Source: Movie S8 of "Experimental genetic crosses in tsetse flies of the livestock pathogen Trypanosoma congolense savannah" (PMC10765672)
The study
The authors make red or green fluorescent lines of three strains of Trypanosoma congolense savannah, a single-celled livestock parasite, combine them in pairs in tsetse flies or in culture, and look for signs of genetic exchange between the lines.

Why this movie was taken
It belongs to the culture experiment, with no fly involved. Attached epimastigotes (a life cycle stage) of strain 1/148 expressing red fluorescent protein (RFP) and strain Gam2 expressing green fluorescent protein (GFP) were dislodged, mixed in about equal numbers and grown together in wells at 27 °C. Wells were sampled at intervals up to 28 days; this sample is from 21 days after mixing. Red reports RFP and green reports GFP; in a red-green merge, a cell containing both proteins would look yellow. The file opens with a text card, followed by a single-panel view; whether other imaging channels appear partway through is not stated. Frame interval and scale are not given.

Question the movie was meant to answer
After co-culture of the two lines, which fluorescent protein or proteins does each trypanosome carry, and how do the cells look and move?

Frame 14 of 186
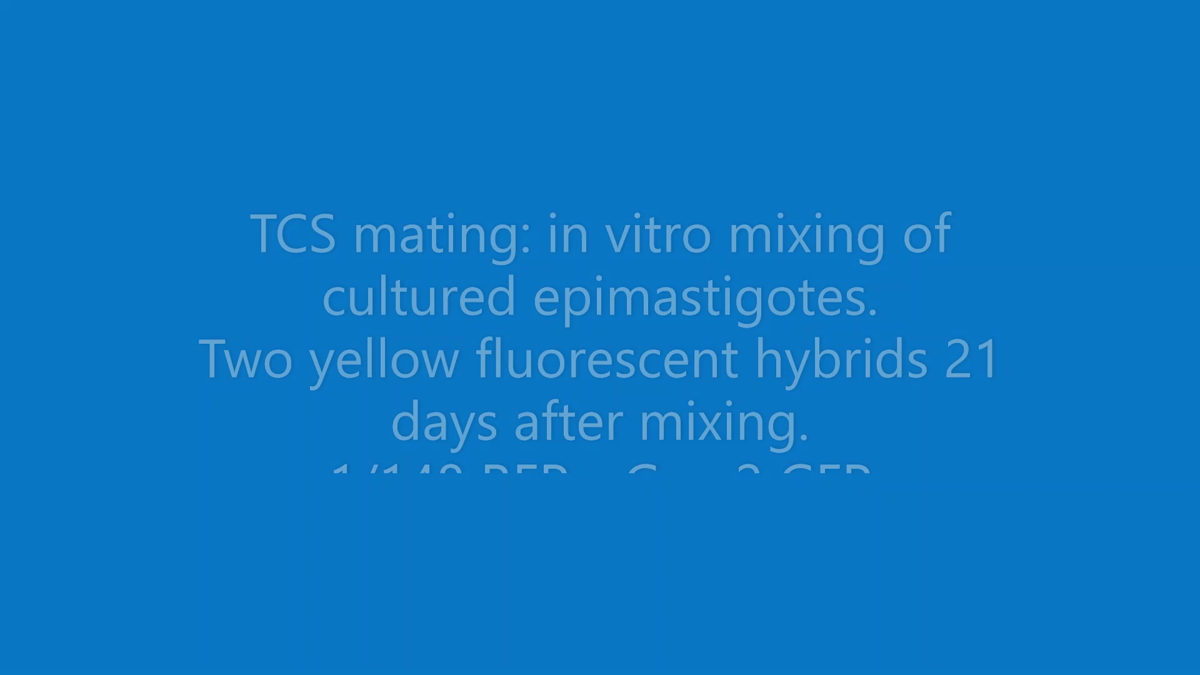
The system is a mixed culture of *Trypanosoma congolense* epimastigotes, a stage that in tsetse lives anchored by its flagellum in the mouthparts and later gives rise to the infective metacyclics. Each cell is elongated, with a single flagellum attached along the body whose beating bends and propels it. Trypanosomes divide mainly clonally, so descendants of 1/148 should keep making only RFP, and those of Gam2 only GFP.

Co-culture tests whether the lines can break that pattern. In the related *T. brucei*, meiosis produces haploid gametes that fuse in the fly's salivary glands, and mixed cytoplasm makes both reporters visible in one cell. If *T. congolense* cells fuse in a similar way, a single trypanosome should carry RFP and GFP together. That signal alone would not prove a stable hybrid: transient cytoplasmic exchange, incomplete separation after fusion or two overlapping cells could also produce it, so shared outlines and signals that move together will matter.

No trypanosomes are visible yet, so their reporters, shape and motility cannot be judged. The title card announces two hybrids carrying both signals 21 days after mixing; that is the authors' interpretation, which the coming frames must support.

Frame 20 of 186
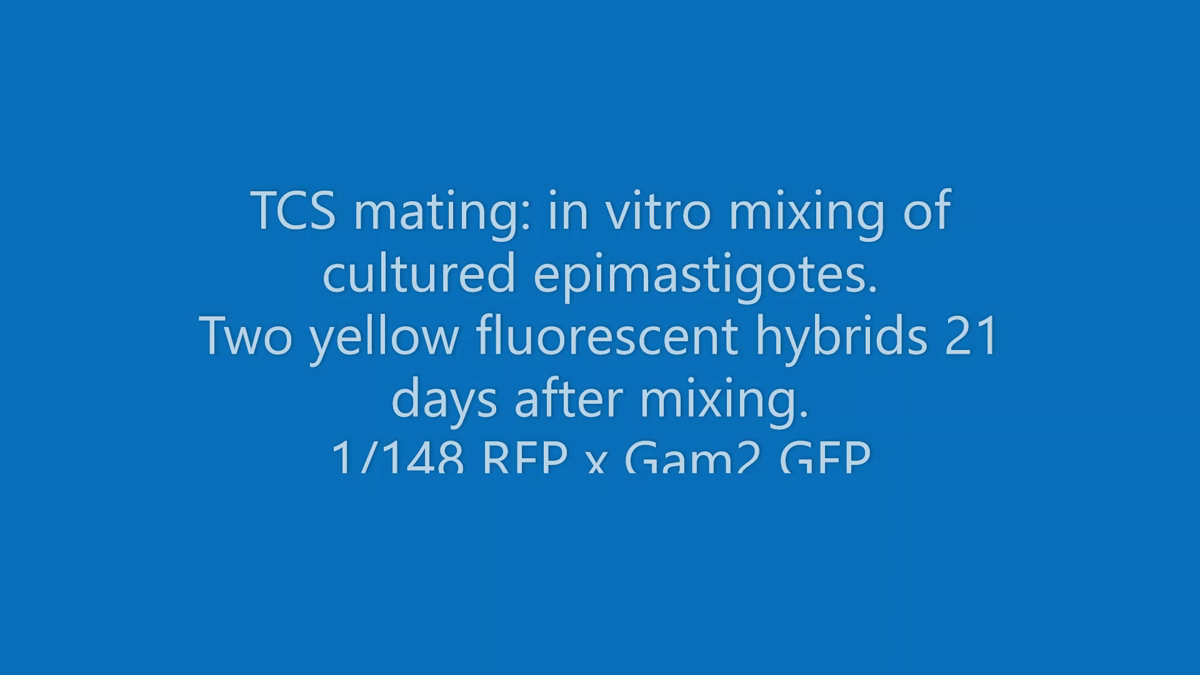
The trypanosomes themselves are still out of view, so this interval says nothing about their reporters, shape or movement; the title card only becomes legible enough to confirm the cross as 1/148 RFP with Gam2 GFP.

The 21-day age matters for what follows. Cultured *T. congolense* procyclics, an earlier fly stage, double in about 8 to 15 hours [PMC2830455]; epimastigotes may be slower, but both lines have probably passed through several generations together. A cell carrying both proteins could therefore have fused recently or descend from an earlier fusion. If it inherited both reporter genes, it would keep making RFP and GFP as it divided. If it received only the other line's protein, that signal should fade through dilution and turnover: in co-cultured *T. brucei* procyclics, swapped protein was gone after about three days [PMC4870996]. A single sampling time cannot by itself separate these histories.

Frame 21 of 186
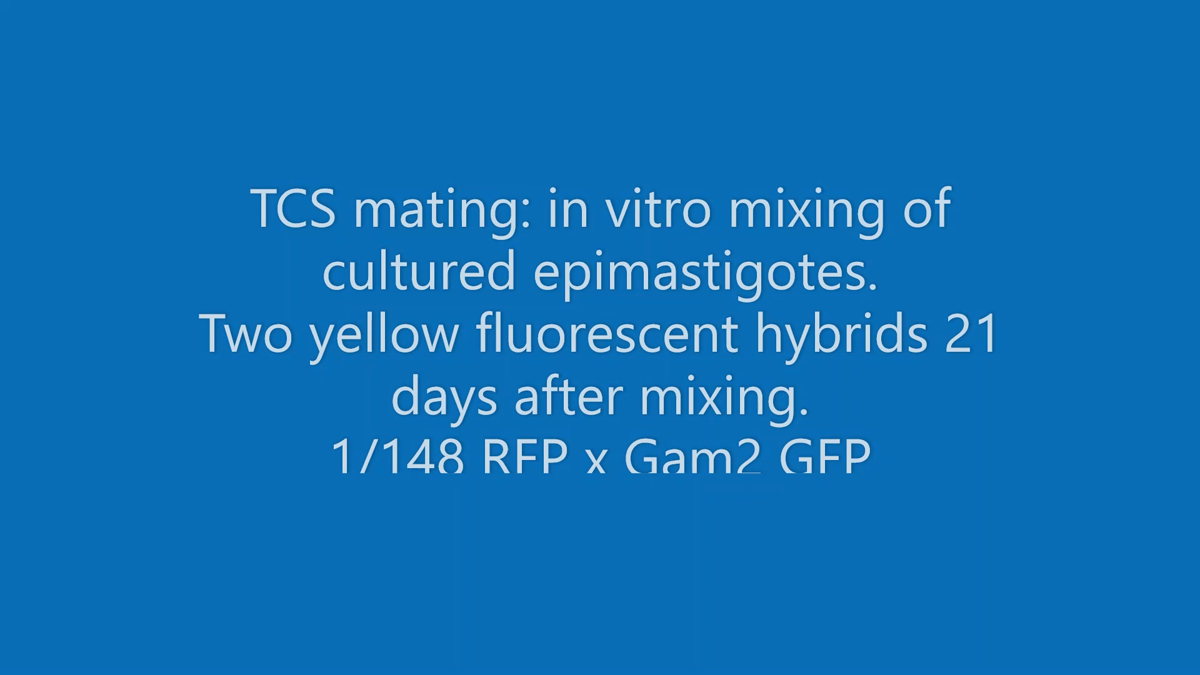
The trypanosomes are still not in view: the title card continues unchanged, so this interval adds no evidence about which reporters the cells carry or how they move.

One point about the setting bears on how to read the cells once they appear. In the fly, *T. congolense* epimastigotes crowd together on the proboscis lining, a likely place for two lines to meet. Here they were dislodged before mixing, so any contact between 1/148 and Gam2 cells had to be re-established in the well, by swimming or by settling and reattaching side by side. Fusion would probably depend on such contacts and on some cells becoming mating-competent, so double-reporter cells could be rare even if the lines are compatible. The card's count of two cannot by itself be read as a mating frequency.

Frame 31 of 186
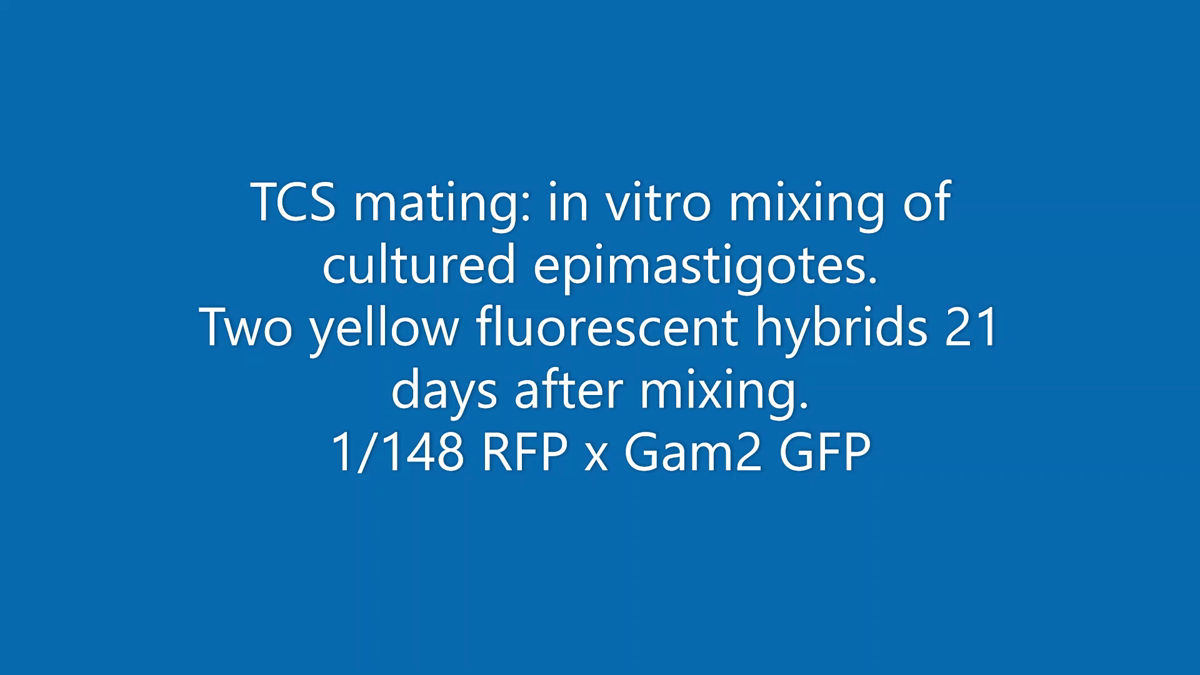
The trypanosomes are still not in view; only the title card is shown, so this interval adds nothing about which reporters they carry or how they swim.

When they appear, flagella will need careful reading. A trypanosome preparing to divide grows a second flagellum beside the old one before it splits, so two flagella on one body would not by themselves indicate fusion. A joined pair could also carry two, each from a different parent, with RFP and GFP spreading through both bodies. A double-reporter cell with one flagellum and a normal beat would be alive and motile, but it would have three possible histories: completed fusion, descent from a fused cell, or a brief exchange of protein followed by separation. The last is real in *T. brucei* cultures, where procyclics merge their flagellar membranes, swap cytoplasmic proteins without any nucleus moving, and can part within minutes [PMC4870996]. Whether *T. congolense* epimastigotes do this is not known to me, and the reporters alone could not show it.

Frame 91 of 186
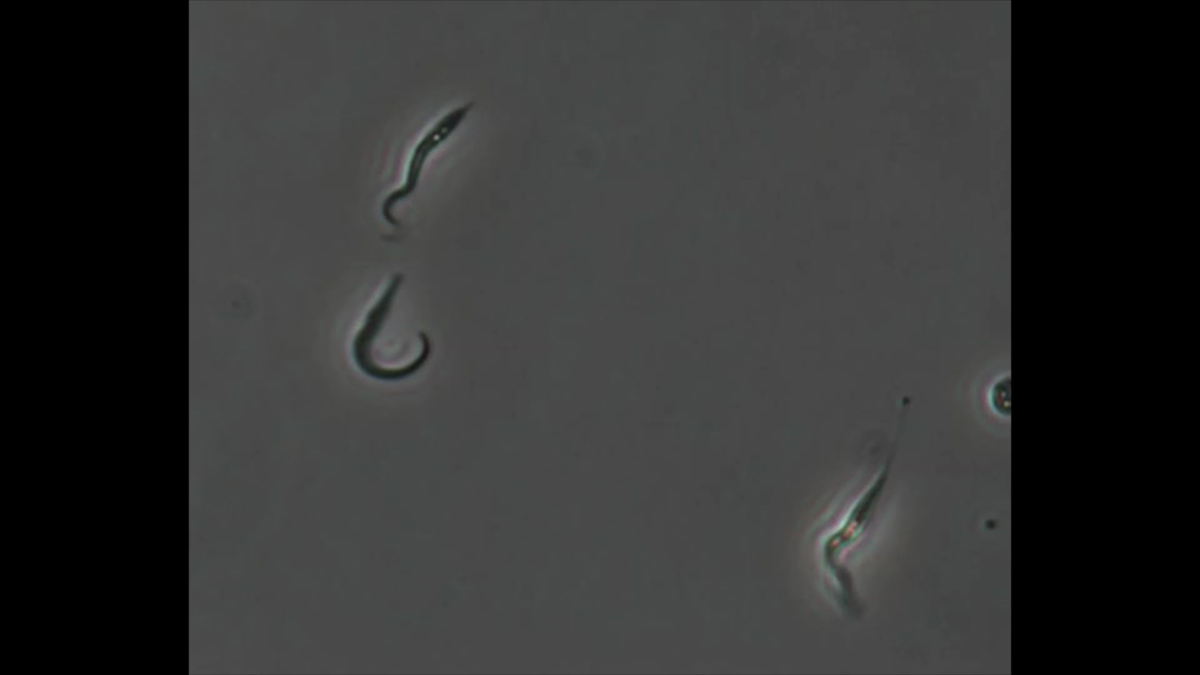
The co-culture now comes into view, with three slender trypanosomes and part of a rounded cell. They are seen by phase contrast, so neither RFP nor GFP can be assigned yet. Bright specks inside some bodies are probably refractile granules such as lipid droplets or acidocalcisomes; a reporter spread through the cytoplasm should light up the whole cell.

The slender cells are caught in different bends, one sinuous, one hooked and one sharply kinked. A flexible body bent by its attached flagellum would take such shapes, but one view cannot establish beating or swimming. The kinked cell tapers into a fine thread ending at a dark dot, perhaps its flagellum touching debris or a drawn-out cell tip.

Two cells lie close together with a gap between their bodies, so nothing here shows fusion. The rounded cell could be stressed or dying, though rounding alone does not prove it.

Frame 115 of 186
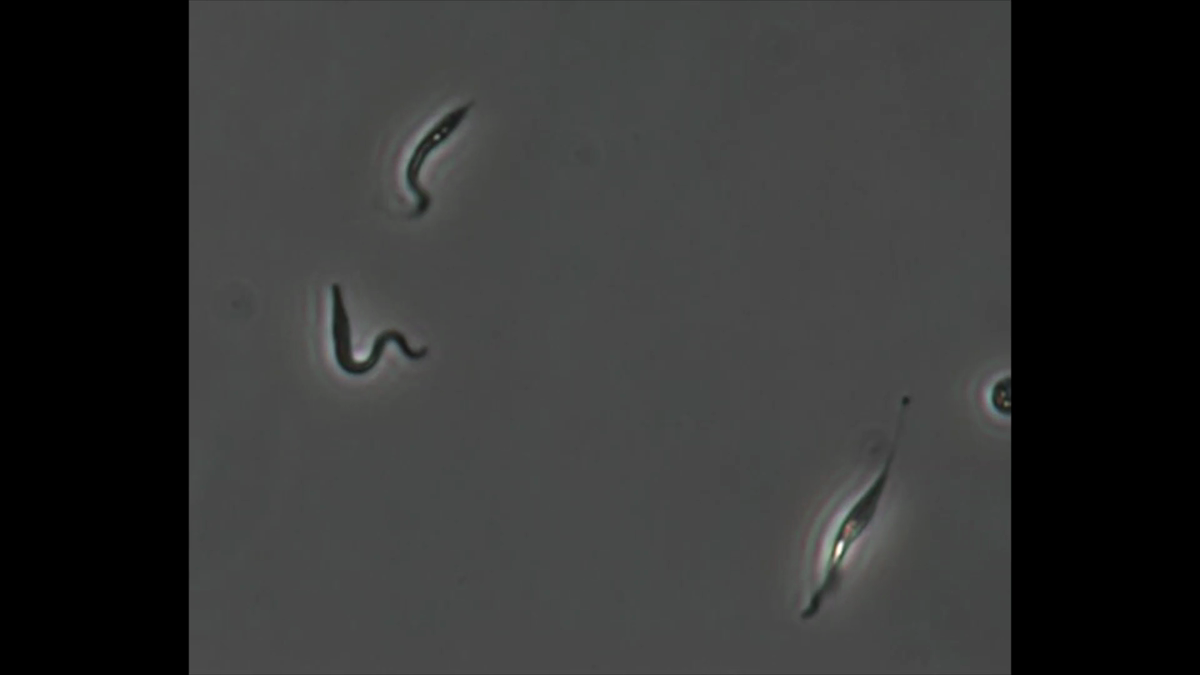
All three slender trypanosomes are alive and beating, though none swims away. The upper and tethered cells are held by their non-beating ends: the upper cell's thick tip and the tethered cell's dot stay put while the opposite ends keep bending, as expected if the flagellum's dynein motors drive the anterior and pull the flexible body with it. The hooked cell is freer. Its thick end first swings by more than a third of the body length as the hook opens into a shallow wave, then holds almost still while the wave deepens. The upper cell keeps whipping its thin end from side to side and partly out of focus. Trypanosome beats run mainly from flagellar tip to base [PMC9536576], but these views are too sparse to follow one.

Holding by the posterior would be accidental sticking, since epimastigotes normally attach by the flagellum. The tethered cell's thread therefore now looks like a drawn-out posterior stuck at the dot; *T. congolense* epimastigotes in the fly can have remarkably elongated posterior ends [PMC3384477]. The rounded cell shows no movement.

The neighbours remain separate, and phase contrast still cannot show who carries RFP or GFP.

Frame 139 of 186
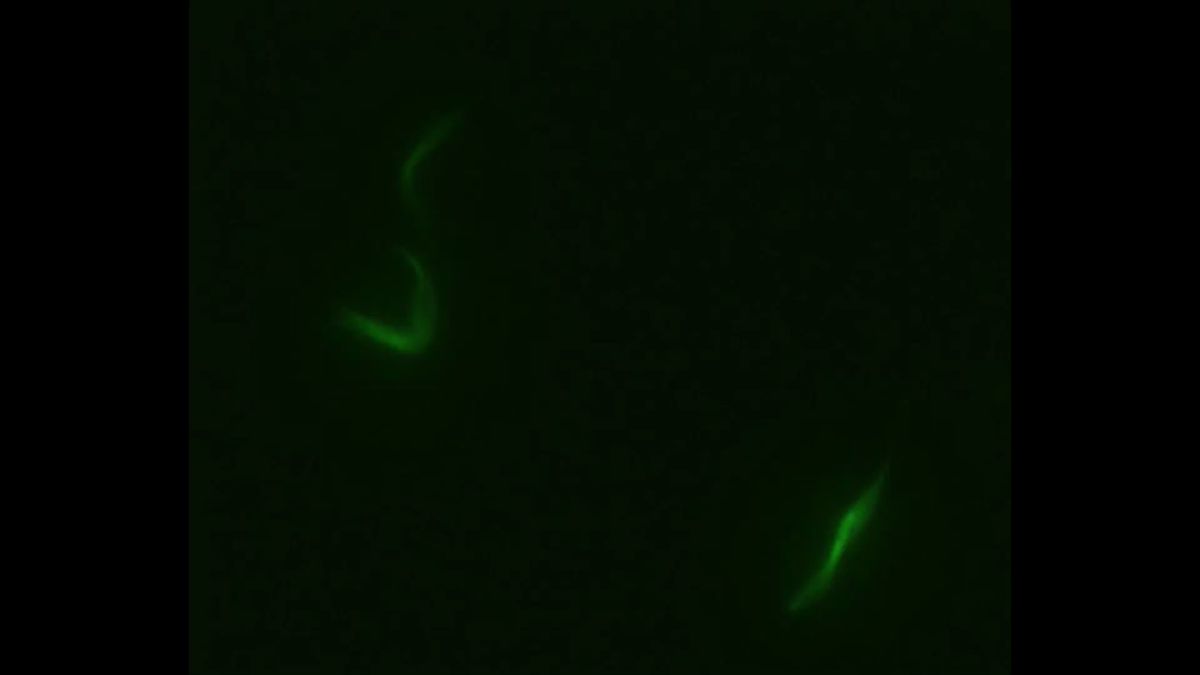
All three slender trypanosomes contain GFP, so each is a Gam2 descendant or has acquired Gam2 protein or its reporter gene. The signal follows each bending body rather than isolated specks, as expected for GFP free in the cytoplasm and unlike granule autofluorescence. The tethered cell's thread and dot barely rise above background, as a drawn-out tip holding little cytoplasm would.

The upper neighbour is dimmest, at about a third of the tethered cell's GFP. It may make less GFP or be diluting inherited protein, but its fast beating and poorer focus could also weaken the signal. The rounded cell shows no clear GFP, so it could be RFP-only or have lost its contents.

GFP alone cannot identify hybrids; RFP in these same bodies is the missing test.

The tethered cell's bright mid-body patch, lying between two dark lines in phase contrast, could pass for a division furrow, but GFP runs across it as a single ridge, so it is probably refractile contents inside one cell.

The cells remain motile: the upper one whips its thin end, while the hooked cell slowly tilts, then appears in a new bend with its thin end curled back and its body shifted by about a fifth of its length. Its thick end pivots, so unlike the other two it is not held there.

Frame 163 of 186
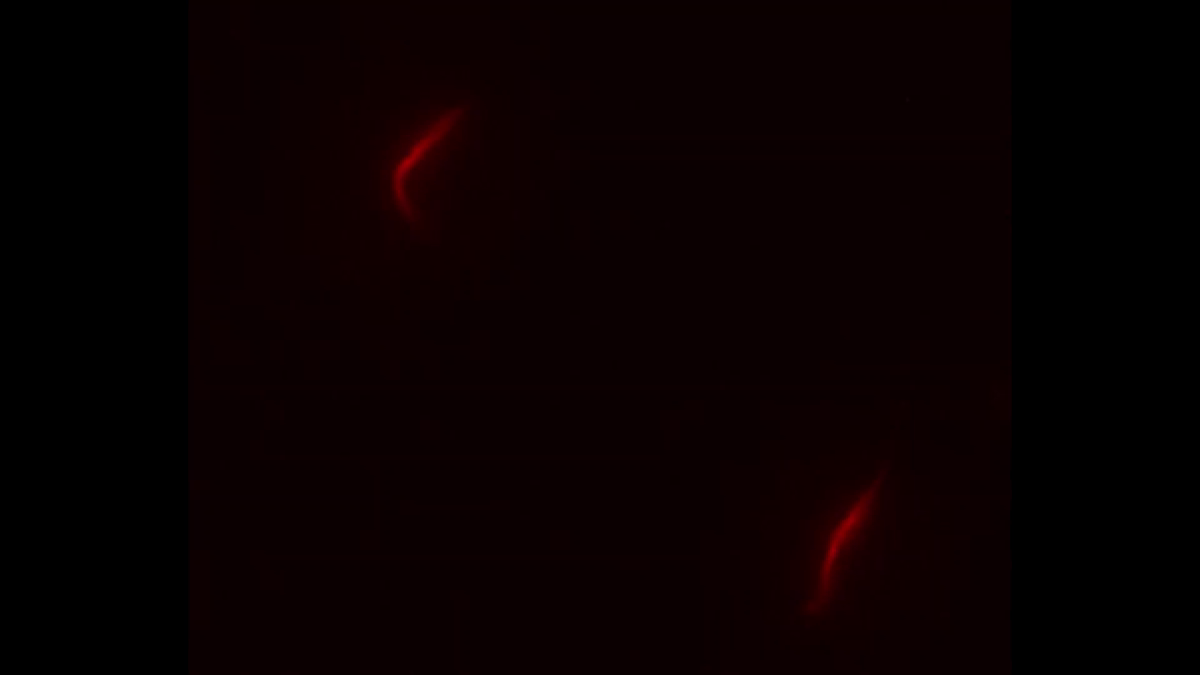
Two of the three trypanosomes, the upper neighbour and the tethered cell, carry both reporters: RFP fills the same bending bodies that contained GFP. The hooked cell remains GFP-only, consistent with an unmixed Gam2 descendant. Since it has more GFP than the upper cell yet shows no RFP, GFP leaking into the RFP channel cannot explain the other two. Each double-positive body also looked like one slender cell in phase contrast, which argues against overlap and supports two double-reporter cells.

The upper cell has less than half the tethered cell's GFP but RFP at least as strong, so poor focus alone does not explain its dim GFP; gene expression or inherited protein probably differs. Fusion fits, but so would a recent exchange of protein, and neither nuclear fusion nor inheritance is shown.

Both remain motile, and the hooked cell swings its fainter arm round so that the body opens the other way. With GFP recorded more strongly, the tethered cell's thread and dot also carry weak GFP, and the thread weak RFP, so this is probably a cytoplasm-containing extension of the same cell. The rounded cell is faint in both channels, only a few percent of the tethered cell's signal; autofluorescence or a leaking, dying cell fits better than an RFP-only trypanosome.

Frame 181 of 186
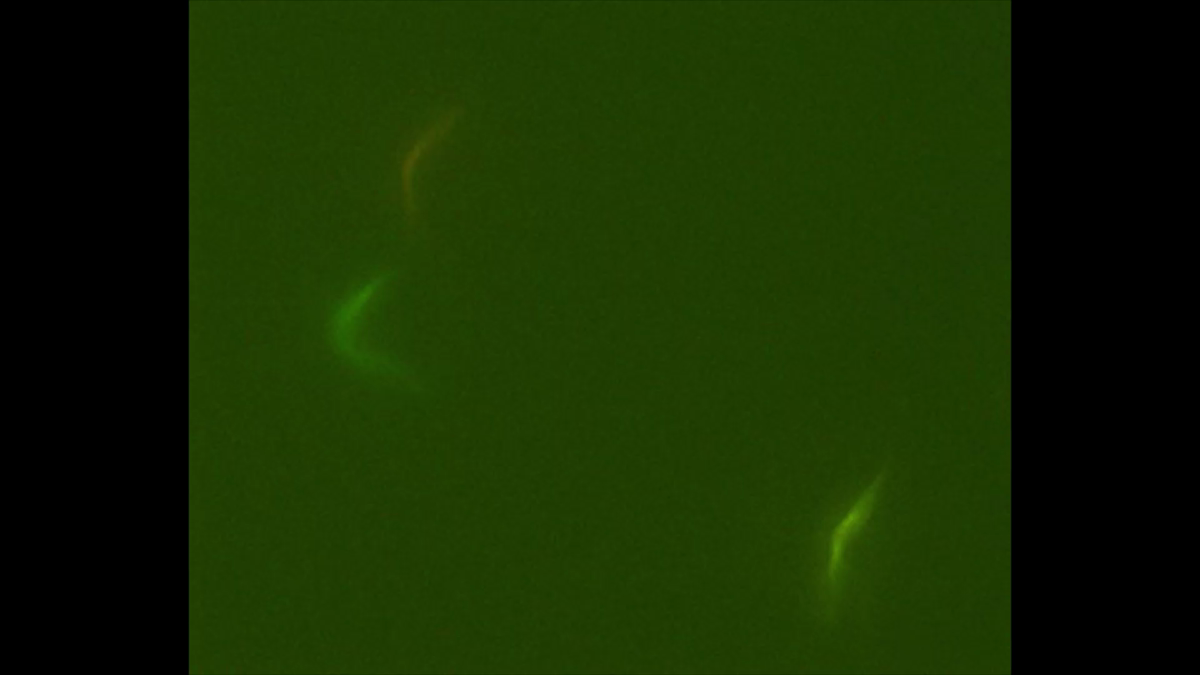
The two hybrid candidates each carry RFP and GFP together. With both signals now recorded in one view, they follow a single outline in each body even as it bends, which further weakens overlap of two cells as an explanation. The balance differs: above the raised background the upper cell has about twice as much RFP as GFP signal, the tethered cell about 0.7 times. These display values are not protein amounts, but unequal expression, gene copy number or dilution of one acquired protein could cause the difference. The hooked cell has GFP with only a weak RFP-side trace, probably leakage because RFP alone showed nothing there.

The double-positive cells stay motile without swimming away. The tethered cell's free end looks forked in two successive views, both prongs carrying both reporters, then single again. A fast-beating tip blurred between its turning points is likelier than a second flagellum, which would suggest division, but the views do not exclude it. The hooked cell now opens the opposite way, so it has turned over or round since its GFP was last seen; its fainter arm then swings first and its brighter arm follows.

These cells are alive with mixed contents, fitting fusion, descent from it or recent protein exchange; nuclear fusion and stable inheritance remain untested.

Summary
In this 21-day co-culture, clonal descent should keep RFP in the 1/148 lineage and GFP in Gam2. Fusion, or exchange of cytoplasmic protein, would put both in one trypanosome. After the title card, three slender trypanosomes and one rounded cell appear in phase contrast (frame 91). By frame 115 the slender cells are beating: the flagellum bends each flexible body, but none swims away. The upper and tethered cells are held by their posterior ends, while the hooked cell pivots and later turns round. GFP fills all three slender bodies at frame 139, weakly in the upper cell. From frame 157 RFP fills the upper and tethered cells but is absent from the hooked cell, and both reporters appear in one view from frame 169. The rounded cell is very faint in both channels and does not move.

The double-positive cells were therefore alive and motile, with contents probably derived from both lines. No fusion or division was seen; the mixing happened before filming. Known mating in *T. brucei* makes fusion plausible, but co-cultured *T. brucei* procyclics also become double-positive by swapping proteins without DNA, losing the borrowed protein in about three days [PMC4870996]. At day 21, such an exchange would have to be recent, whereas inherited genes could keep both reporters on.

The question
The movie answers this largely. The tethered cell carries strong GFP and RFP. The upper cell carries RFP and weaker GFP. The hooked cell, GFP-only, argues against GFP leaking into the RFP channel. No RFP-only cell is present here, but in a companion two-channel recording from a fly cross, an RFP-only part of a cell gave almost no GFP-side signal, whereas the upper cell's GFP-side signal is about half its RFP. Settings may differ, but leakage is an unlikely cause. The rounded cell's identity is unresolved.

All three slender cells look like single, elongated trypanosomes (frame 91) and bend actively (frames 115 to 181). Two double-reporter cells are supported, though calling them genetic hybrids is not proven.

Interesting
1. The two double-positive cells differ two- to threefold in RFP-to-GFP balance on the display scale: the upper is RFP-rich, the tethered GFP-rich. They may differ in gene copy number or expression, or one may be diluting acquired protein. The difference is fairly certain, its cause unknown. Cloning each cell, following both reporters through divisions, and measuring DNA content and parental markers would separate these.

2. The tethered cell has a fine thread ending in a dot, with weak reporter signal reaching along it. It is probably a drawn-out posterior: *T. congolense* epimastigotes in the fly can have extremely elongated posterior ends [PMC3384477]. Adhesion or incomplete division could also stretch it. My confidence is moderate. Membrane and microtubule labelling, with longer filming, would test this.

3. The tethered cell's beating end looks forked around frames 169 to 180. Motion blur of one beating tip is likelier, but a second flagellum would mean that a double-reporter cell was preparing to divide. A bright mid-body slit in phase contrast (frames 115 to 133) is not a clear furrow, since GFP runs across it unbroken. High-speed filming and a flagellum and DNA label would decide.

